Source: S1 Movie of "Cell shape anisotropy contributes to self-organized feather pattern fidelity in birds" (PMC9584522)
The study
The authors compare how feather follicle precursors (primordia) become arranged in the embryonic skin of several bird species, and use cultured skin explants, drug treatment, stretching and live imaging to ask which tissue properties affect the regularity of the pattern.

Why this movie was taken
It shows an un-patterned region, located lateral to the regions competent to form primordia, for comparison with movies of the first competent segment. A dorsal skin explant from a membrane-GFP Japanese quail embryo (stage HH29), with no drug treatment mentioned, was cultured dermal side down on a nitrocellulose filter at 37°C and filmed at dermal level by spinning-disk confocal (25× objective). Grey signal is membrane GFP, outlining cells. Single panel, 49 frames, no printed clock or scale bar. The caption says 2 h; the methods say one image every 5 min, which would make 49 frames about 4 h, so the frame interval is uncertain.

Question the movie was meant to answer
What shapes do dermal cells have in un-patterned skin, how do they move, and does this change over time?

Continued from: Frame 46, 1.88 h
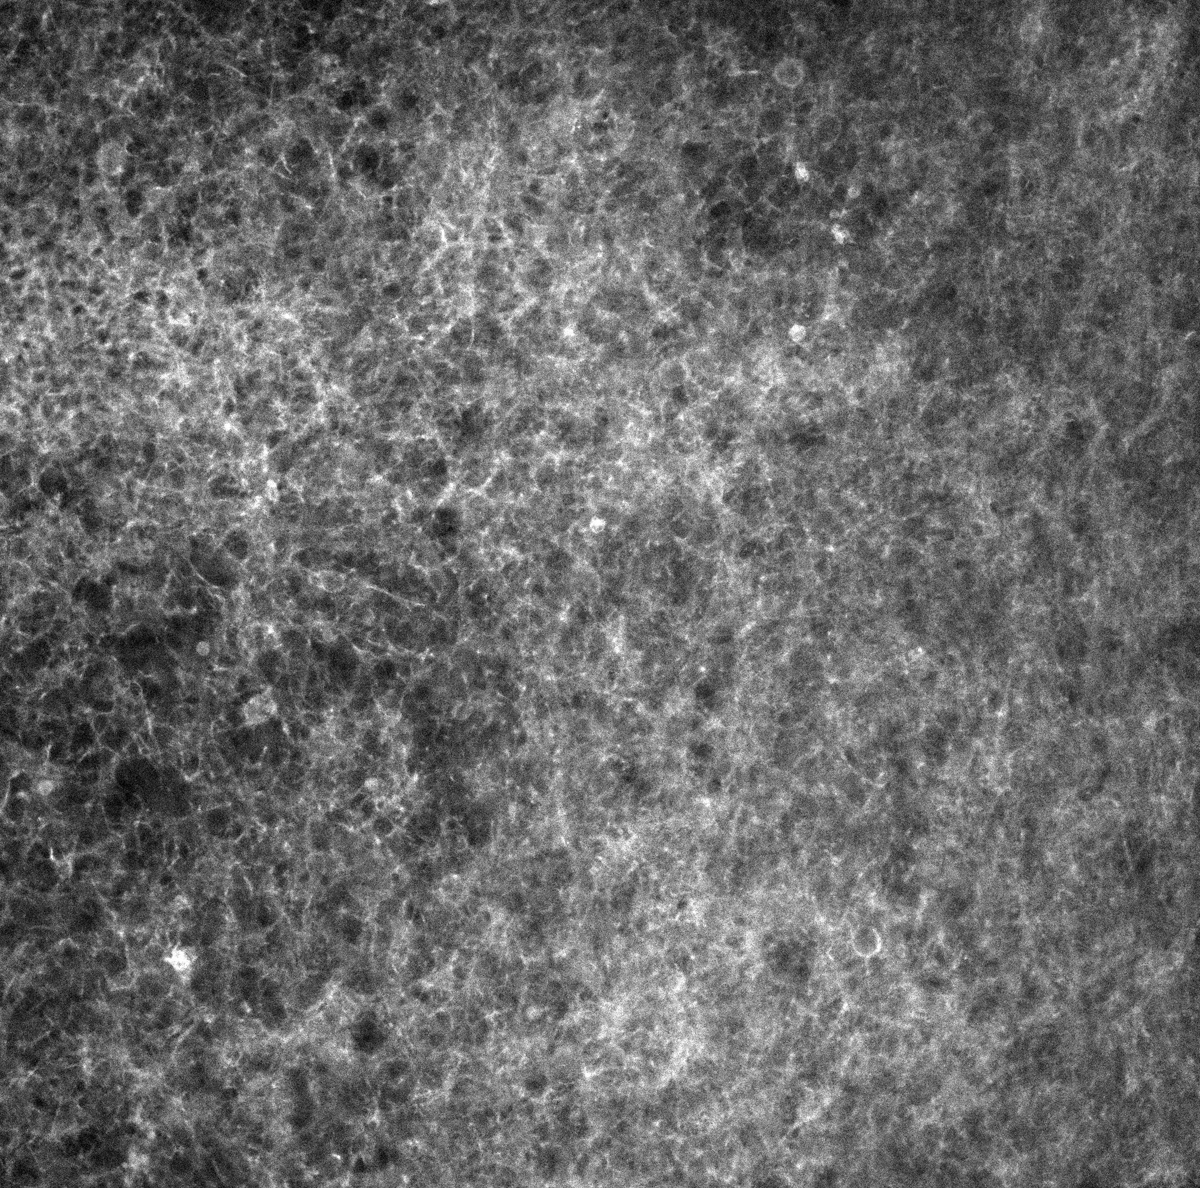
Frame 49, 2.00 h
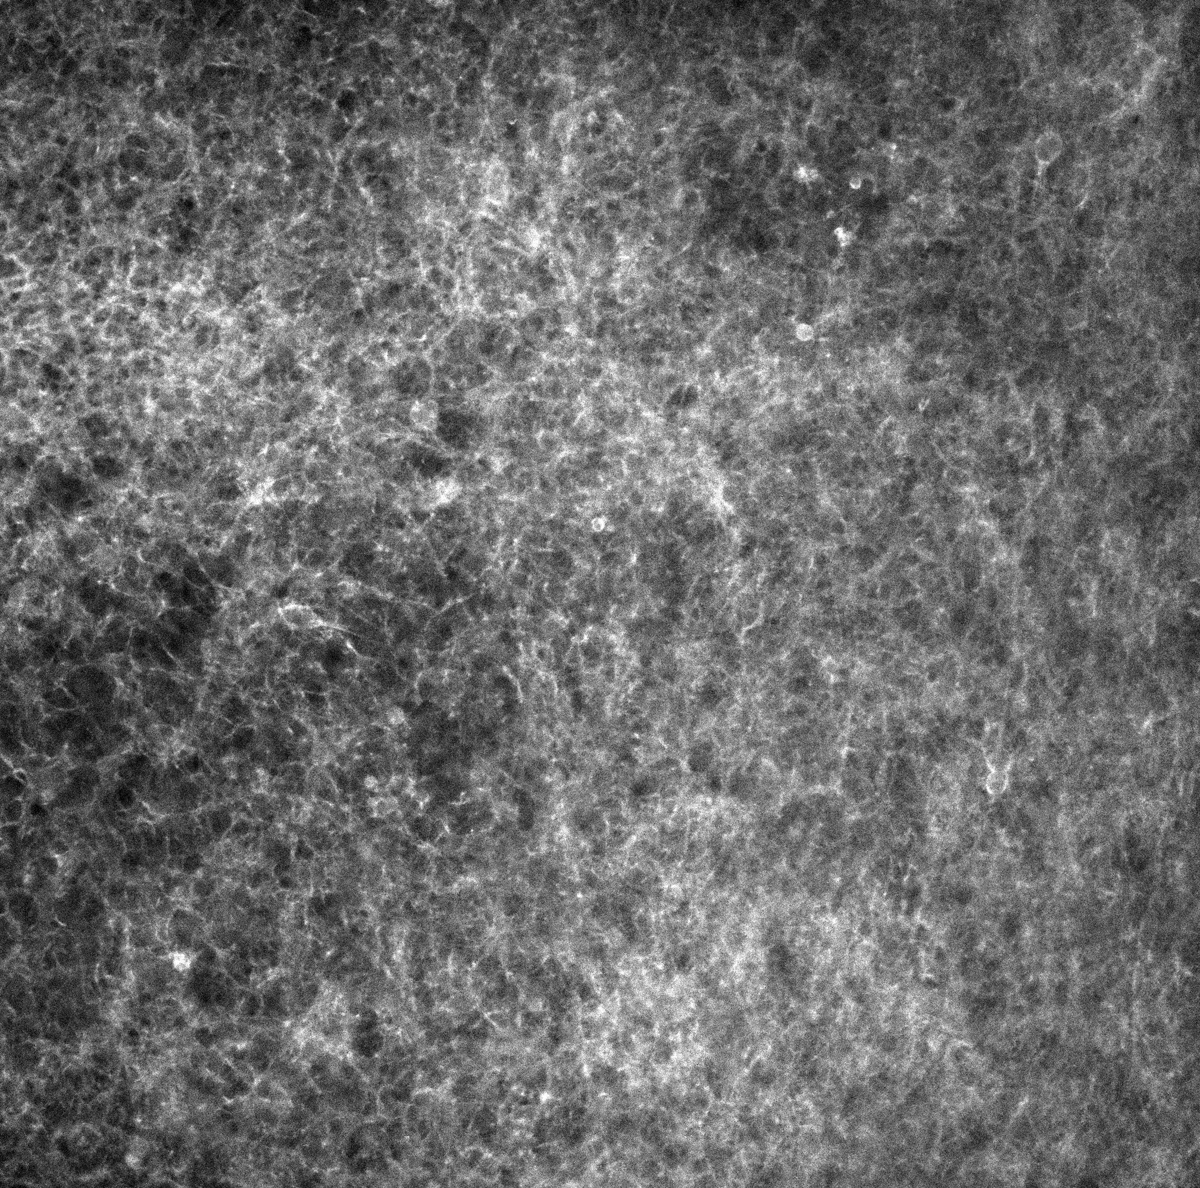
Across most of the unpatterned dermis the cells end much as they began: stellate cells remodel their processes in place, a few round up or divide, and no shared axis or condensation has emerged. The left side has changed. Its upper tissue slides another quarter of a rounded-cell diameter, bringing the total to about two and a half diameters, and it is now a brighter, finer mesh, above a darker strip with larger gaps. This broad band is not a compact primordium; converging tissue or a change in depth could explain it.

Toward the lower right, one cell forms a clean ring, holds it for two frames, then becomes a smaller rounded body with two forked processes. The fork may outline a second daughter, but only one is resolved. At left, the ragged granular cell sharpens into a pinched, two-lobed profile and fades into the mesh, which favours division over a macrophage. At upper left, another cell sharpens into a ring, then blurs into an oval, while a new rounded cell at upper right keeps a trailing process.

The compact bodies in the upper dermis barely move. The one near the middle becomes a tiny hollow ring, perhaps an apoptotic body swelling or being digested inside a phagocyte.

Protrusion and turnover therefore persist without visibly organising the tissue. In chicken, loose lateral dermis fails to pattern although its cells can move and can aggregate around FGF (PMC6383868), so too few cells or missing signals are likelier reasons than immobility. Frame-to-frame focal changes mean slow individual migration cannot be excluded.

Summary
The un-patterned dermis behaves as a mesenchyme that renews itself cell by cell while most of the tissue stays put. At 0 h, membrane GFP outlines a dense mesh of cells with fine processes pointing many ways, and no condensations. The processes keep remodelling throughout, with no lasting shared axis. From the first intervals, scattered cells round up. Some split into touching pairs and merge back into the mesh, most clearly around 0.5–1.12 h and 1.4–1.62 h; others blur or respread with no visible split. Compact, membrane-rich bodies, probably dying cells or debris inside phagocytes, appear by 0.42 h. Several remain near the same sites for an hour or more while others fragment or fade by 1.9 h. The exception to stillness is the upper left edge, where the honeycombed layer and the tissue around it slide steadily one way from about 0.45 h. At 2.00 h there is still no condensation. In competent skin, epidermal and dermal signals gather such cells into primordia; here cell density or those cues are probably too low (in chicken, density falls from medial to lateral skin; PMC6383868). Times follow the labels and would roughly double at 5-minute intervals. The 8 h companion film of competent skin has 96 frames, which matches 5 minutes.

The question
The movie answers partly. Dermal cells are mostly irregular and stellate, without a common orientation, apart from cells that round temporarily and a small group of parallel processes near 1.88 h. Texture alignment across the field stays very weak from start to end (about 0.06–0.09 on a scale of 0 to 1), with a slight, constant bias on the right. In the companion film of a competent segment it is 0.3–0.4 for most of the film, and bright clusters form by its end. Cells extend and retract processes. Most of the field moves less than half a rounded-cell diameter in the whole movie, and compact bodies at lower left and upper middle shift by a similar amount or less. Tissue at the upper left edge is different: it moves together by about two and a half rounded-cell diameters, fastest after 1.6 h. Whether this is dermis, epidermis or both is unclear, and a changing depth may add to it. I see no sustained change toward elongation, alignment or clustering. The dense label hides most individual outlines, and focus shifts, so individual migration and subtle changes in shape remain unresolved.

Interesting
Some rounding cells keep long processes (1.12 h; a forked one at 2.00 h). These may anchor cells or guide respreading; in mouse skin some dividing dermal cells keep processes and migrate along them (PMC10553821). I am fairly sure of the shape but unsure that all are mitotic. Sparse membrane labelling with a chromatin reporter, filmed in 3D, would test this.

Compact bodies are more numerous at 1.12 and 1.54 h than at 0 h, and several persist. Cell death may outpace clearance, perhaps because of culture or light exposure. I am moderately sure they are corpses, and less sure of the cause. Caspase and macrophage markers, unfilmed explants and freshly fixed skin would help.

The left side splits in two as the edge slides. Above, the mesh becomes brighter and finer; below, a strip becomes darker and its gaps roughly double in mean area, while the right side does not coarsen in this way. The change is clear, but the cause is not: converging tissue, explant relaxation, looser packing or a tilted layer changing depth could each do it. Z-stacks with nuclear and epidermal labels, filmed with the body axes marked, could separate these.

